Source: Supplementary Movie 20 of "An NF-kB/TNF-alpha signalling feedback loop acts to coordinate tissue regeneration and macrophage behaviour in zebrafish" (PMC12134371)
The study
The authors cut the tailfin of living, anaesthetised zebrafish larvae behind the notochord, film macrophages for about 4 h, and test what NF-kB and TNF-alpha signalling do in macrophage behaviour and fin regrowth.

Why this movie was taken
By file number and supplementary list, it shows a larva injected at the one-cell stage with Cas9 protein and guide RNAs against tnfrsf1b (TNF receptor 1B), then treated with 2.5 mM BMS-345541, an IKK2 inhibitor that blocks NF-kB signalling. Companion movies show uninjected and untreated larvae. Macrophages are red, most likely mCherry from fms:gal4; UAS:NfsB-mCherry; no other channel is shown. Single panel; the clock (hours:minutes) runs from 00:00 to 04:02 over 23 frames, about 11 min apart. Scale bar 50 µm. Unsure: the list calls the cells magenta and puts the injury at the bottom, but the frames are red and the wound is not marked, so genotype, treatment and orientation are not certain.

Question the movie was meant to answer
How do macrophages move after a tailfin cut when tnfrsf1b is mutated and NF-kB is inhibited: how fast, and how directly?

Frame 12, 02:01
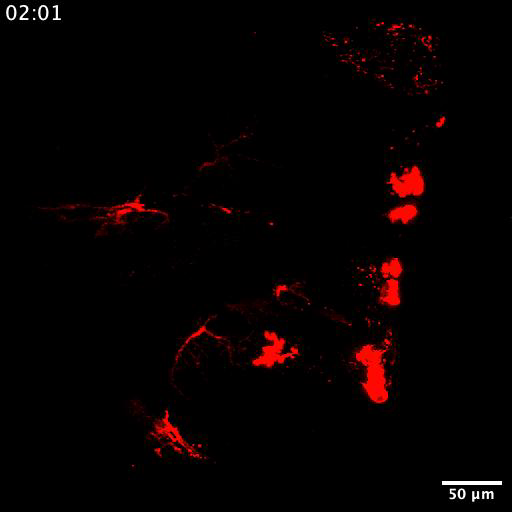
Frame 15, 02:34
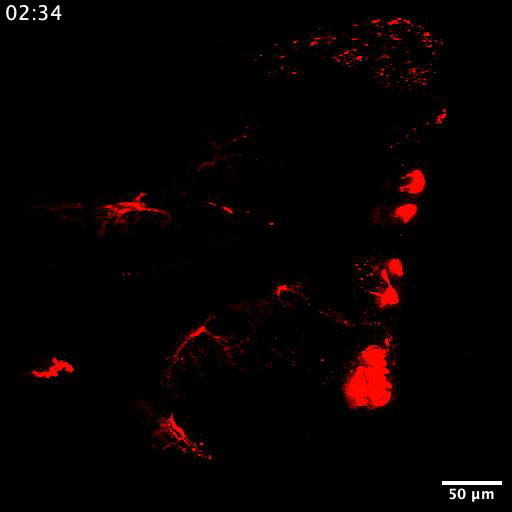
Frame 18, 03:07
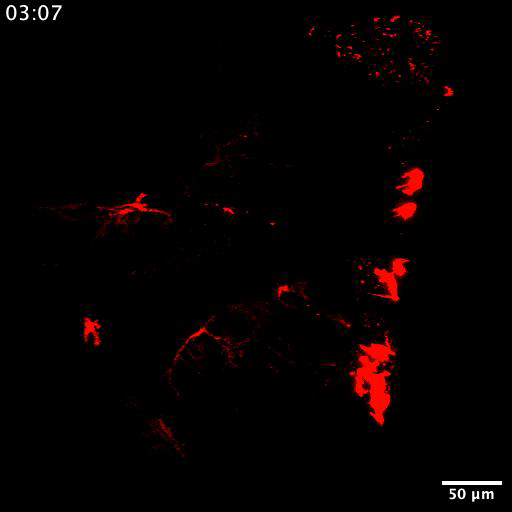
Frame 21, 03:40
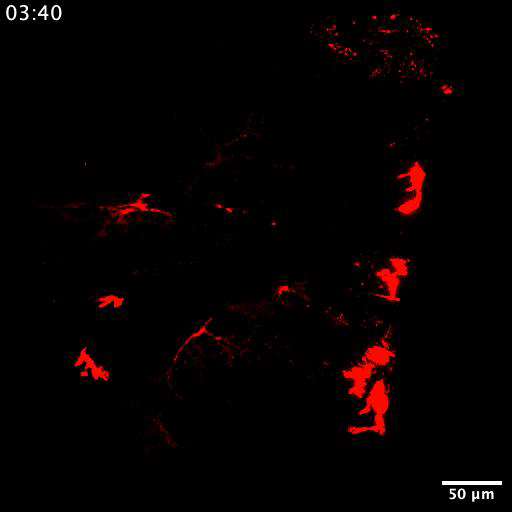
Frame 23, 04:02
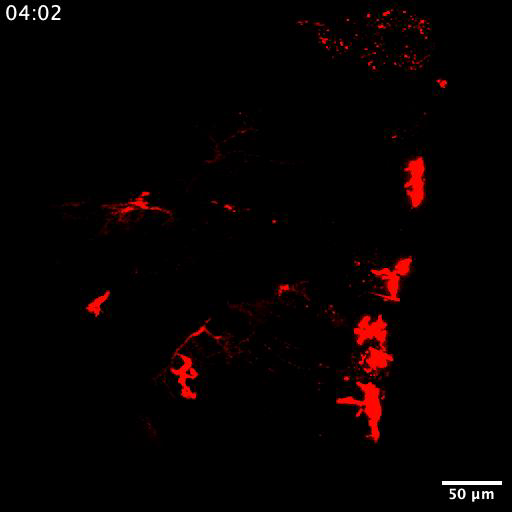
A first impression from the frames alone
A retained macrophage holds one straight, needle-like process at a fixed place for about 100 minutes, where the same cell had earlier extended and lost one. Frames: from 02:23 to 04:02 this cell carries a thin, straight, fin-directed spike, about 20-25 µm long from 02:56. Its tip stays within roughly 4-5 µm while the rest of the cell changes from compact to broadly lobed. Other long processes in the row last about one to three frames. The same cell pointed to nearly the same spot at 01:39-01:50, then lost that process by 02:01. Established: larval fin folds contain stiff, parallel actinotrichia, and cells can extend along fibres. Inference: the spike may lie on a fibre, in a slit in the cut tissue or on a fixed target such as debris or a nerve ending. It would then be an anchored sensing or holding structure rather than exploratory probing. The notes mention that the spike persists but not its fixed tip or its return to one site.

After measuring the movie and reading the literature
Wound macrophage keeps one straight needle on one line
In a cut zebrafish tail fin, one macrophage at the wound edge keeps a thin straight process on one fixed line for about 100 minutes while the rest of the cell reshapes, and one macrophage in another larva does something similar away from the wound, which suggests, without proving it, that both lie along an unseen fibre.

The test that would decide this, imaging the fin's fibres together with the macrophage, cannot be run on these movies. A count of how long other processes last was tried twice and failed to recover the spike itself. So the behaviour below is seen, but its cause, its rarity and its link to the treatment are untested.

What is seen: one macrophage at the cut edge keeps a thin straight process pointing into the fin in all ten frames from 02:23 to 04:02. Its line stays within about 1 µm, at 10-18 degrees, while the body turns from a compact blob into a tall branched cell. The place is dark in the first frames and at 02:01, so it is not an object lying beneath. A thicker process at 01:39-01:50 pointed to nearly the same place, 2-3 pixels lower.

The first reader's fixed tip does not hold. The faint end stops at a video compression block edge, and the bright end draws back 5-10 µm after 02:45. The line is fixed; a held target is not shown.

One of five other movies has a clear second case. In Supplementary movie 18 (MOESM19) a macrophage away from the wound lies on a needle about 35-45 µm long, whose fitted position changes by about 0.2 pixel over 50 minutes while side arms and a curved process come and go. The needle projects on both sides of the body and both lit ends move the same way, though the lit stretch also shortens. Before the cell settled there the line was mostly unlit. Two cells in two larvae therefore fit a rail better than a probe gripping something with its tip. Supplementary movie 6 has a short possible case; three movies showed none clearly by eye.

In a larval fin the obvious rail is an actinotrichium, a stiff collagen rod (established knowledge). The paper's Figure 4 shows straight fin structures fanned in the same sense as the two needles, steep forward and shallow behind. This is inference, and texture in the main movie supports it only weakly. A taut cell-made process, a tissue groove or an axon remain possible.

The paper's text by keyword, Figures 4 and 7, Supplementary Figure 11 and Table 10 concern speed, direction and genotype, not processes. The nearest opened paper shows fin mesenchymal cells holding actinotrichia with pseudopodia (PMC7591588). What is left as new is a macrophage appearing to do the like, in two cells. Cells lying along fibres is familiar, so this is a new case of a known kind, awaiting a fibre label.

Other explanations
Cell-built stiff process or retraction fibre kept taut (about 18%). For: bright part thins and shortens after frame 16; cell 2's lit length also falls. Against: cell 2's needle is two-sided with both ends moving the same way.
Slit, fold or tissue groove (about 12%). For: cell 1 is at the cut. Against: cell 2 is far from it.
Sensory axon or other cell process as track, or debris target (about 8%). For: axons run in the fin (established knowledge). Against: straightness; no target visible; the labelled process that stops beside cell 2's needle is wavy.
Separate fluorescent object (about 1%). Against: dark at frames 1-2 and 12.
Codec artefact (about 1% for the spike; likely for part of the tip's constancy). The spike is oblique and present in luma and chroma; block edges are not oblique.
TNF or NF-kB effect: untested; 1 cell per larva, and the clear repeat is listed as having no inhibitor.

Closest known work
Nearest opened: PMC7591588 (passages): fin mesenchymal cells extend pseudopodia that encircle and hold actinotrichia and lie elongated along them. Same: long process on a straight fin fibre. Differs: mesenchyme with labelled fibres. Left as new: a macrophage keeping such a process for 50-100 min while its body reshapes (2 cells, fibre not shown).
PMC5805328 (opened by keyword, a check, only the abstract passage matched): fin-fold mesenchyme migrates along actinotrichia.
PMC6602581 (opened by keyword): macrophage recruitment and collagen by second harmonic in larval fin wounds; passages read do not link single processes to fibres.
Abstract only, not opened: PMC8484481 (collagen guides endothelial cells in fin regeneration); PMC13120675 (actinotrichia guide migrating cells); PMC10585809 (macrophage filopodia).
No retrieved paper reports a macrophage on an actinotrichium, from eight searches of open abstracts.

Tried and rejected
Tip fixity as evidence for an anchor: rejected (block edge at x=368; bright end moves 5-10 µm).
Process-lifetime counts: two versions, both failed the positive control in the main movie, missing or splitting the spike; they also pick up pigment and fin-cell signal. No rate is claimed.
Scan for straight persistent ridges in four movies: recovered the MOESM19 needle (run of 7, ending at frame 22) but also many compact or autofluorescent bodies; no rate.
Phase correlation on the upper speckle field, and on frames 12-13 of the arc, failed with jumps of tens of px; two local puncta wander 2-7 px and are poor landmarks.
Static texture orientation 14-18 deg at coherence 0.25-0.29: hint only.

